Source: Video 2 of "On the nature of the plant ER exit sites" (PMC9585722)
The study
The authors use high-resolution Airyscan confocal microscopy in living plant cells to examine how the endoplasmic reticulum (ER), ER exit sites and Golgi bodies are arranged relative to one another. Most experiments use transient expression in tobacco leaf epidermal cells.

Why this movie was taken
To compare the tobacco observations with Arabidopsis thaliana (Col-0) plants stably expressing both markers. No drug treatment is mentioned. Green is GFP-HDEL, which labels the ER lumen; magenta is ST-mRFP, which labels the medial/trans cisternae of Golgi bodies. Single merged view, 12 frames, 488 by 488 pixels. Scale bar 0.5 µm. No clock is printed and the frame interval for this movie is not stated (other time series in the paper use 0.8 s). The tissue filmed is not specified for this movie.

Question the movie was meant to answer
How are the ER and Golgi bodies shaped and positioned relative to each other in stably transformed Arabidopsis, and how does this change over time?

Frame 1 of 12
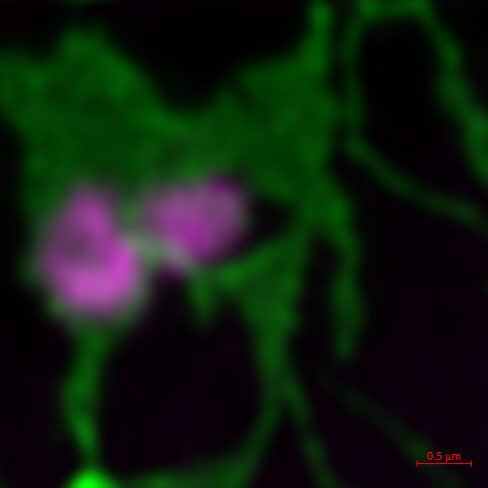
In the cortical cytoplasm of this Arabidopsis cell, two Golgi stacks lie over or under the ER, the compartment that supplies them with newly made protein. GFP-HDEL fills the ER lumen, where it is kept by HDEL-receptor retrieval. It shows a broad, sheet-like ER region continuous with narrow tubules that branch around ER-free cytoplasm. ST-mRFP marks the medial/trans cisternae, so the cis side and the COPII exit sites between the two organelles are unlabelled here.

Each Golgi body is just under 1 µm across. One has a bright, uneven rim and dimmer centre, as expected if its disc-shaped cisternae are seen roughly face-on with the marker richer at the margins; the other is more solid and probably tilted. Both sit near the edge of the sheet where it gives way to tubules, and GFP-HDEL spans the whole footprint of each at about sheet brightness, with a brighter ER bridge between them. The organelles therefore overlap along the optical axis, which is not proof of contact. The intense luminal spot where a tubule reaches the edge of view may be a local swelling or part of an ER body.

In other plant cells, Golgi stacks travel with the ER, driven by actin and myosin, and stay physically tethered to it (PMC5853478). The coming frames test whether that association holds as the ER remodels; a single frame cannot show attachment.

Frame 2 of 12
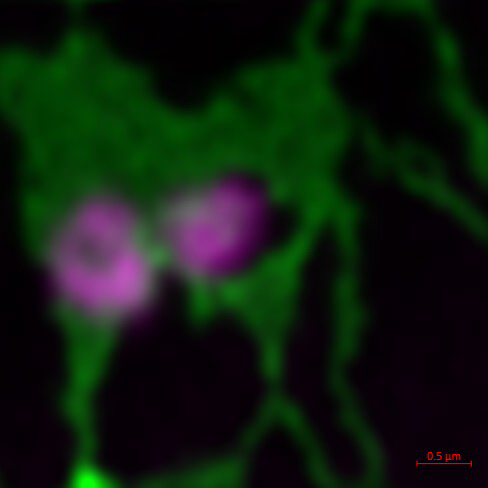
Both Golgi stacks shift the same way, toward the ER-free gap beside the more solid stack. The ring-shaped stack moves about 0.1 µm and the other nearly 0.2 µm, while the sheet's outline largely holds. The stacks are therefore moving relative to the sheet rather than being carried by wholesale drift. This fits a mobile tether, though continued proximity does not prove one. The ER bridge between them shrinks to a small spot, perhaps because it thinned or left the focal plane.

The ring-shaped stack still overlaps ER throughout and shows a clearer dim centre. The more solid stack now reaches past the sheet: about a fifth of its area lies over the ER-free gap, so it looks divided where GFP-HDEL stops beneath or above it, without any need for tilt.

The tubules remodel faster than the sheet. One that seemed to end freely now continues as a long strand, while one side of a neighbouring polygon has opened. Actin–myosin-driven extension and sliding are likely causes, but tubules moving into or out of focus could contribute.

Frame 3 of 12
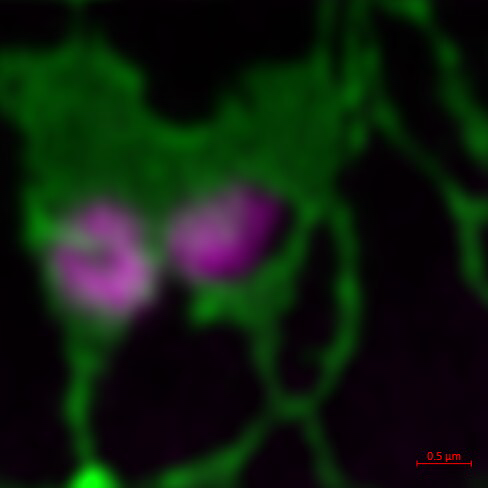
The tubular ER rewires faster than the Golgi bodies travel. The long strand beside the sheet swings sideways by a few tenths of a micrometre and now meets the neighbouring branch point, enclosing a narrow polygon. Below it, two strands are replaced by one, which suggests junction sliding or zippering with homotypic fusion. In plants, RHD3 proteins mediate such fusion, but neither they nor the motors are visible here. Across the gap, the oblique tubule loses its tiny loop and is rerouted, though focus could contribute.

The ring-shaped stack does not measurably move, and its ST-mRFP rim stays closed around the dim centre. What changes is the ER: a strand nearly twice as bright as the sheet now enters over its outer margin and reaches the centre, making the ring look notched. A tubule has probably slid over or under the cisternae. The other stack shifts less than 0.1 µm further into the ER-free pocket beside it, so nearly a third of it now lies off the ER, still cradled by ER at its edges. The stacks thus stay beside ER as nearby tubules reconnect, consistent with a local, flexible attachment.

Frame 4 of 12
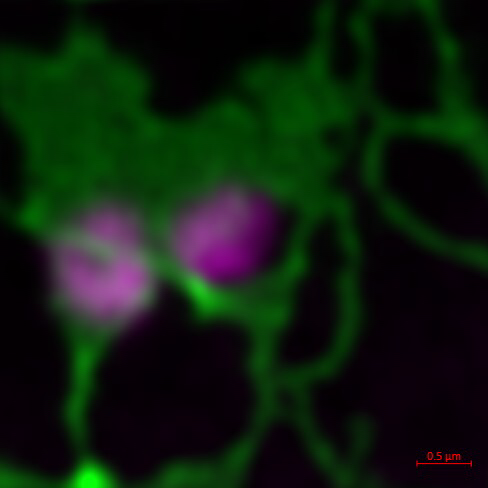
The tubular ER keeps rewiring while both Golgi stacks stay almost in place, so network remodelling need not displace a stack. Beyond the sheet's tubule-bearing edge, the oblique tubule has given way to a bowed one, and a cross-strand now closes a rounded polygon. Tubule sliding and fusion probably built it, though strands rising into focus could contribute. The adjacent sheet margin retracts slightly and shows small gaps, perhaps fenestrations as sheet converts to tubule.

Below the stacks, the narrow polygon shortens as its lower junction shifts about 0.3 µm toward the sheet and opens into a tiny triangle, consistent with junction sliding. A short stub nearby may be a growing or retracting tubule tip.

The strand that entered over the ring-shaped stack now crosses it completely and runs on, without a break, as the ER bridge along the more solid stack's margin. One ER strand about 2 µm long, brighter than the sheet, thus passes both Golgi bodies. This favours a tubule lying over or under the cisternae rather than a tilted disc, and shows that the bridge's earlier shrinkage was not a lasting loss.

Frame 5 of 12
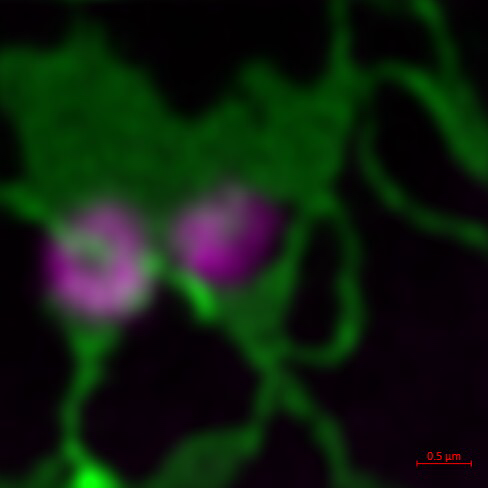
The ER tubules rewire again by moving their junctions, while neither Golgi stack travels more than about 0.1 µm. The cross-strand's end nearest the sheet jumps roughly 0.4 µm along its neighbour, enlarging the rounded polygon at the expense of the one beside it. Two strands leaving the adjacent sheet corner become one, as expected if they zippered together, although one may have left focus.

The small gaps in that sheet margin close, so the sheet-to-tubule conversion suggested in the last note did not persist; they were transient or marginal openings.

Below the more solid stack, the narrow polygon shortens again, the tiny triangle closes and the ER cradling the stack widens into a small wedge-shaped sheet, perhaps as converging tubules merge. The neighbouring stub disappears, by retraction or defocus.

The fine strand across the ring-shaped stack now lines up with a tubule entering from beyond it. This strengthens the case for a tubule passing over or under the cisternae, rather than tilt alone.

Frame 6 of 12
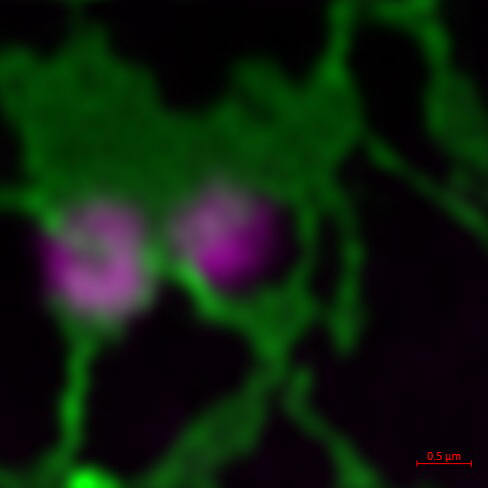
The tubular ER changes its connections in this interval, yet both Golgi stacks shift by only about 0.02 µm. The narrow polygon beside the more solid stack loses its lower strand, but a shorter, fainter link nearer the sheet still closes it, so the outer tubule's tip projects free below. Junction sliding along that tubule would explain this, or retraction of one strand and formation of another. The diagonal tubule below separates from the shared junction and ends in a hook, through detachment or because a linking segment left focus.

Farther out, the cross-strand bounding the rounded polygon vanishes, merging neighbouring gaps, and the bowed tubule straightens toward the sheet corner. Straightening suggests a tubule under tension settling into a shorter path.

The small wedge-shaped sheet persists but draws back from one side of the more solid stack, opening a narrow gap. The bright strand still hugs the opposite margin, so ER borders the stack only in part. The lower sheet extends toward the junction as a tubule there broadens. The strand across the ring-shaped stack persists and still continues into the bridge, supporting a stable crossing.

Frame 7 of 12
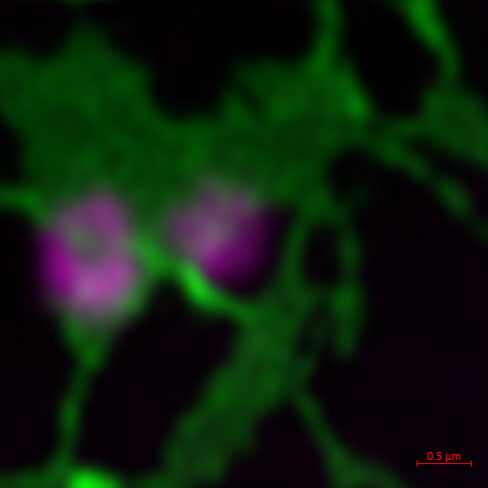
The ER now converts tubule to sheet below the more solid Golgi stack. The narrow neck joining the wedge-shaped sheet to the lower sheet widens from about 0.3 to nearly 0.6 µm, making one continuous sheet. Membrane flow from the adjoining sheet, or merging tubules, could do this. In plants, fewer curvature-stabilising reticulons favour sheets, but they are not labelled here.

The network also gains connections. The short link that closes the narrow polygon slides slightly toward the sheet, and a second, fainter strand appears below it, while the outer tubule's tip still projects beyond. The hooked tubule rejoins the sheet, so its separation was brief or a focus effect. Farther out, a strand now links the sheet corner to the neighbouring ER patch.

The ring-shaped stack shifts just under 0.1 µm and the other about 0.04 µm in the same direction, no more than the sheet margin itself wavers, so there is no sign of directed transport. The ER bridge between them becomes clearer. The strand across the ring-shaped stack dims but stays continuous from beyond its outer margin to the bridge, so the crossing holds.

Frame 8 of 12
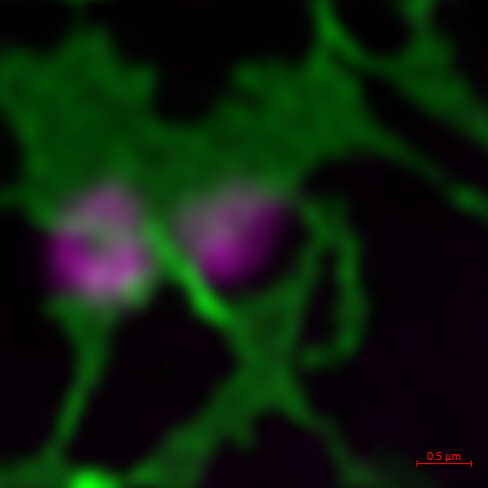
The ER trades one set of connections for another, while both Golgi stacks shift together by only about 0.1 µm. They now go back toward the narrow polygon, reversing the small shift just before, which looks like local wobble rather than transport. The sheet corner loses its link to the neighbouring ER patch, which now meets the strand leaving the sheet farther out. That opens a long gap, as expected if the junction slid along the sheet margin, although breakage and fresh fusion would look similar.

The sheet edge retracts beside the narrow polygon, leaving only a faint link. The polygon's short cross-link disappears and the outer tubule's tip curls back to reach, or almost reach, the wedge-shaped sheet, lengthening the polygon. The lower sheet narrows farther down, so the conversion to sheet in the last note is already partly reversing.

The ER bridge between the stacks straightens into one continuous bright strand, perhaps under tension. The strand over the ring-shaped stack is clearer again and joins it, and the tubule beneath that stack broadens, so ER borders the stack on more than one side.

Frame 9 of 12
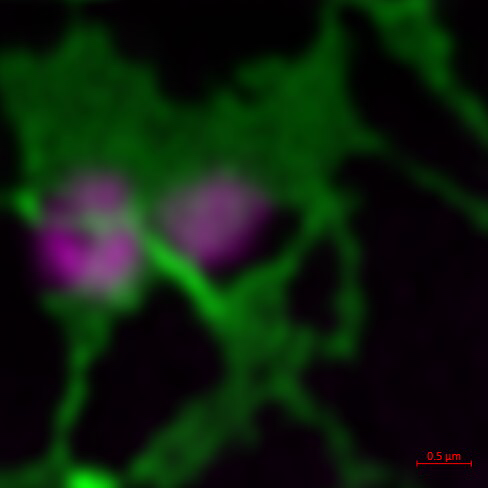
The more solid Golgi stack slips about 0.2 µm toward the sheet and the ring-shaped stack, matching its largest earlier step, while the ER cradle behind it stays roughly in place. An ER-free pocket therefore opens on its trailing side, and the share of the stack lying off the ER falls from about a third to a tenth, as if it slid over or under the sheet margin. A flexible tether to the sheet or bridge would allow this, but tilt or a focus shift could also alter the overlap.

The ring-shaped stack moves about 0.1 µm the same way. The ER bridge runs straight into the strand crossing its centre, and a bright tubule end marks where that strand leaves the outer margin, so the crossing tubule persists although one short segment is now faint.

The sheet re-extends to the narrow polygon's apex, reversing its last retraction, while the polygon shortens, widens and nearly closes. A small gap appears in the sheet below, perhaps a fenestration. Farther out, the neighbouring ER patch detaches from the sheet corner's strand within view, so its links remain short-lived.

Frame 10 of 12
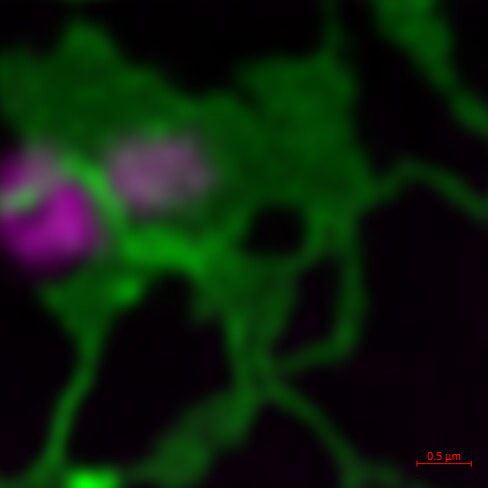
Both Golgi stacks now make a much larger, shared move, the ring-shaped one by about 0.5 µm and the more solid one by nearly 0.7 µm, while most of the ER sheet outline holds. Myosin-driven transport along actin is probably pulling them, and moving in nearly the same direction suggests a shared track or mechanical link.

The two stacks exchange their settings. The more solid one leaves its cradle and lies wholly over or under the sheet; its ST-mRFP is no dimmer than a moment ago, so overlap with ER, rather than defocus, accounts for its paler look. The ring-shaped one moves off the sheet, with about half its area now over ER-free cytoplasm. ER closes in behind the solid stack, turning the trailing pocket into a rounded, fully enclosed gap.

The ER strand reshapes with the move. Still continuous, it crosses the ring-shaped stack, arches around its margin and runs between the two bodies, as expected if it is pulled along or flows with them. The stack stays ring-shaped under it. The tubule and triangular ER patch beneath stay nearly in place, so not all adjoining ER is carried along. The narrow polygon is closed again by a long lower strand.

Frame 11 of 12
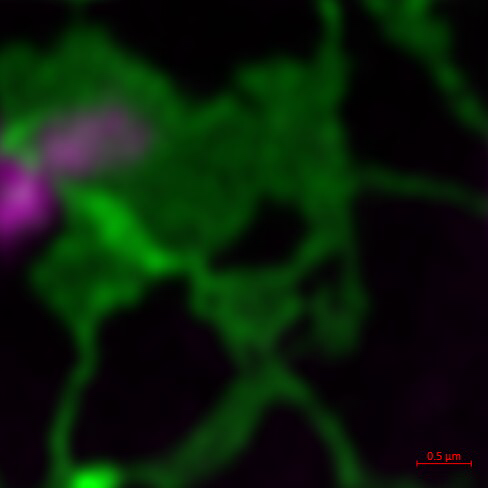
Both Golgi stacks continue in the same direction, with another step of about 0.6–0.7 µm for the more solid one; the ring-shaped one, now partly out of view, advances by a few tenths of a micrometre at least. This sustained run favours active transport, probably by myosin on actin, over the random-looking wobble seen before. The second stack closes on the first and looks elongated, about twice as long as wide, which suggests a tilted disc. Its ST-mRFP is no dimmer than before the step, and both stacks have faded gradually through the movie, probably by bleaching.

The leading end of the ER strand between them advances with the stacks, while its bright body thickens and straightens behind them and the stretch joining the two thins. This fits ER drawn along with the Golgi, or membrane flowing the same way.

The triangular ER patch broadens and merges with the strand, yet its tubule barely moves. The enclosed gap extends toward the departed stack, thinning the ER beside it to a narrow neck. Farther out, the narrow polygon's lower strand gives way to fainter links, the outer tubule's end broadens, and the bowed tubule straightens, probably under tension.

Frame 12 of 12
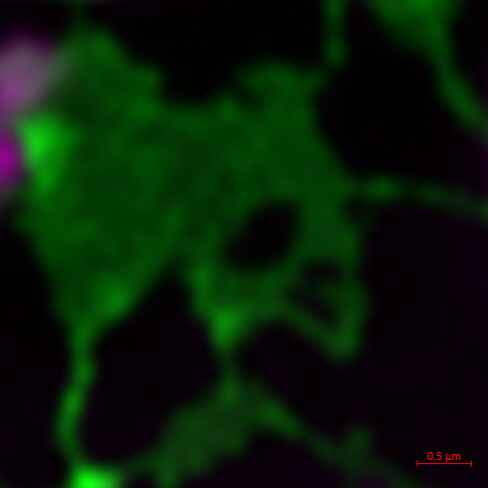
Both Golgi stacks keep running the same way, and the brightest ER again lies beside them. The strand that trailed them is replaced by a compact wedge pressed against the ring-shaped stack. If this is the same ER, its bright body advanced about 1 µm; alternatively, the strand drained into the piece already between the stacks. The second stack travels at least 0.8 µm and draws level with its partner at the edge of view. This strengthens the case for local ER being carried along with the Golgi, probably through a tether, although membrane flow remains possible. The second stack's catching up argues against a rigid link between them.

The surrounding network does not follow as a block. Where the strand lay, the triangular patch fuses into one broad sheet still anchored to its nearly stationary tubule, and the thin neck beside the enclosed gap thickens. Below, the wedge-shaped sheet pinches to a fine thread as the junction retreats, and a clear strand closes the narrow polygon again. The sheet corner draws back from its strand, leaving an apparently free tip, though defocus could contribute. Across the movie, Golgi–ER association outlasts individual tubule connections.

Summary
GFP-HDEL shows the ER lumen as a broad sheet continuous with tubules, and ST-mRFP shows two Golgi stacks overlapping its margin. In other plant cells, the ER supplies Golgi bodies with cargo, and both move on actin and myosin while tethered. The frame interval is unstated, so times are frame numbers.

In frames 1–9 the stacks shifted 0.2 µm or less per frame, back and forth, ending only about 0.2 µm from where they began. Nearby tubules meanwhile bent, slid, met and separated, although focus changes may explain some events. Below the more solid stack, ER widened into sheet by frame 7, then partly reversed. From frame 4 one bright ER strand, about 2 µm long, crossed the ring-shaped stack and ran on between the two.

In frames 10–12 both stacks ran the same way, the more solid one covering about 2 µm, probably by myosin-driven transport. Bright ER accompanied them, appearing as a wedge beside them in frame 12. Sheet filled most of the space they left, while a rounded gap remained.

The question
The movie answers this partly. The Golgi bodies are just under 1 µm across, one ring-shaped and the other more solid, probably discs at different tilts. Both sit near the sheet–tubule boundary, but their overlap with ER is variable: both were fully overlapped in frame 1, a third of the solid one lay off the ER by frame 4, and in frame 10 it was wholly over the sheet while half the ring-shaped one was off it. Tubules rewire without displacing the stacks, and when the stacks run, nearby bright ER goes too while most of the network stays (frames 9–12). This supports a flexible association but does not prove a tether. One optical plane cannot separate contact from overlap, and ER exit sites are unlabelled. The companion tobacco movie also shows stacks beside ER sheets and gaps, some staying while others travel, but without a matched measurement.

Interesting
1. Bright ER accompanies the moving stacks (frames 9–12). It could be a tethered subdomain or membrane flowing along the same track. Co-movement is clear to frame 11; whether the frame 12 wedge is the same ER, and the cause, are uncertain. Pulling one stack with an optical trap after latrunculin B stops actin-based movement would test whether ER follows the Golgi itself; in Arabidopsis such ER tubules usually follow, sometimes across a gap (PMC5853478).

2. The strand crossing the ring-shaped stack persists from frame 4 to frame 10, even during the first large step. A tubule may pass over or under the cisternae, or carry an exit site there; in Arabidopsis, exit sites ring Golgi stacks within ER cavities and move with them (PMC7322076). I am confident of the overlap, unsure of its depth. Fast 3D imaging with a SEC24 or SEC16 marker, or correlative electron tomography, would resolve it.

3. Some ER points hardly move: the bright luminal spot, and the outer tubule's end, which returns to nearly the same place (frames 1, 7, 9, 12). They could be ER–plasma membrane anchors. Confidence is moderate for persistence, low for identity. Co-imaging NET3C, VAP27 or SYT1, which mark such contacts in plants (PMC6355705), and mutants such as syt1, whose ER network is less stable (PMC5100027), would test this.

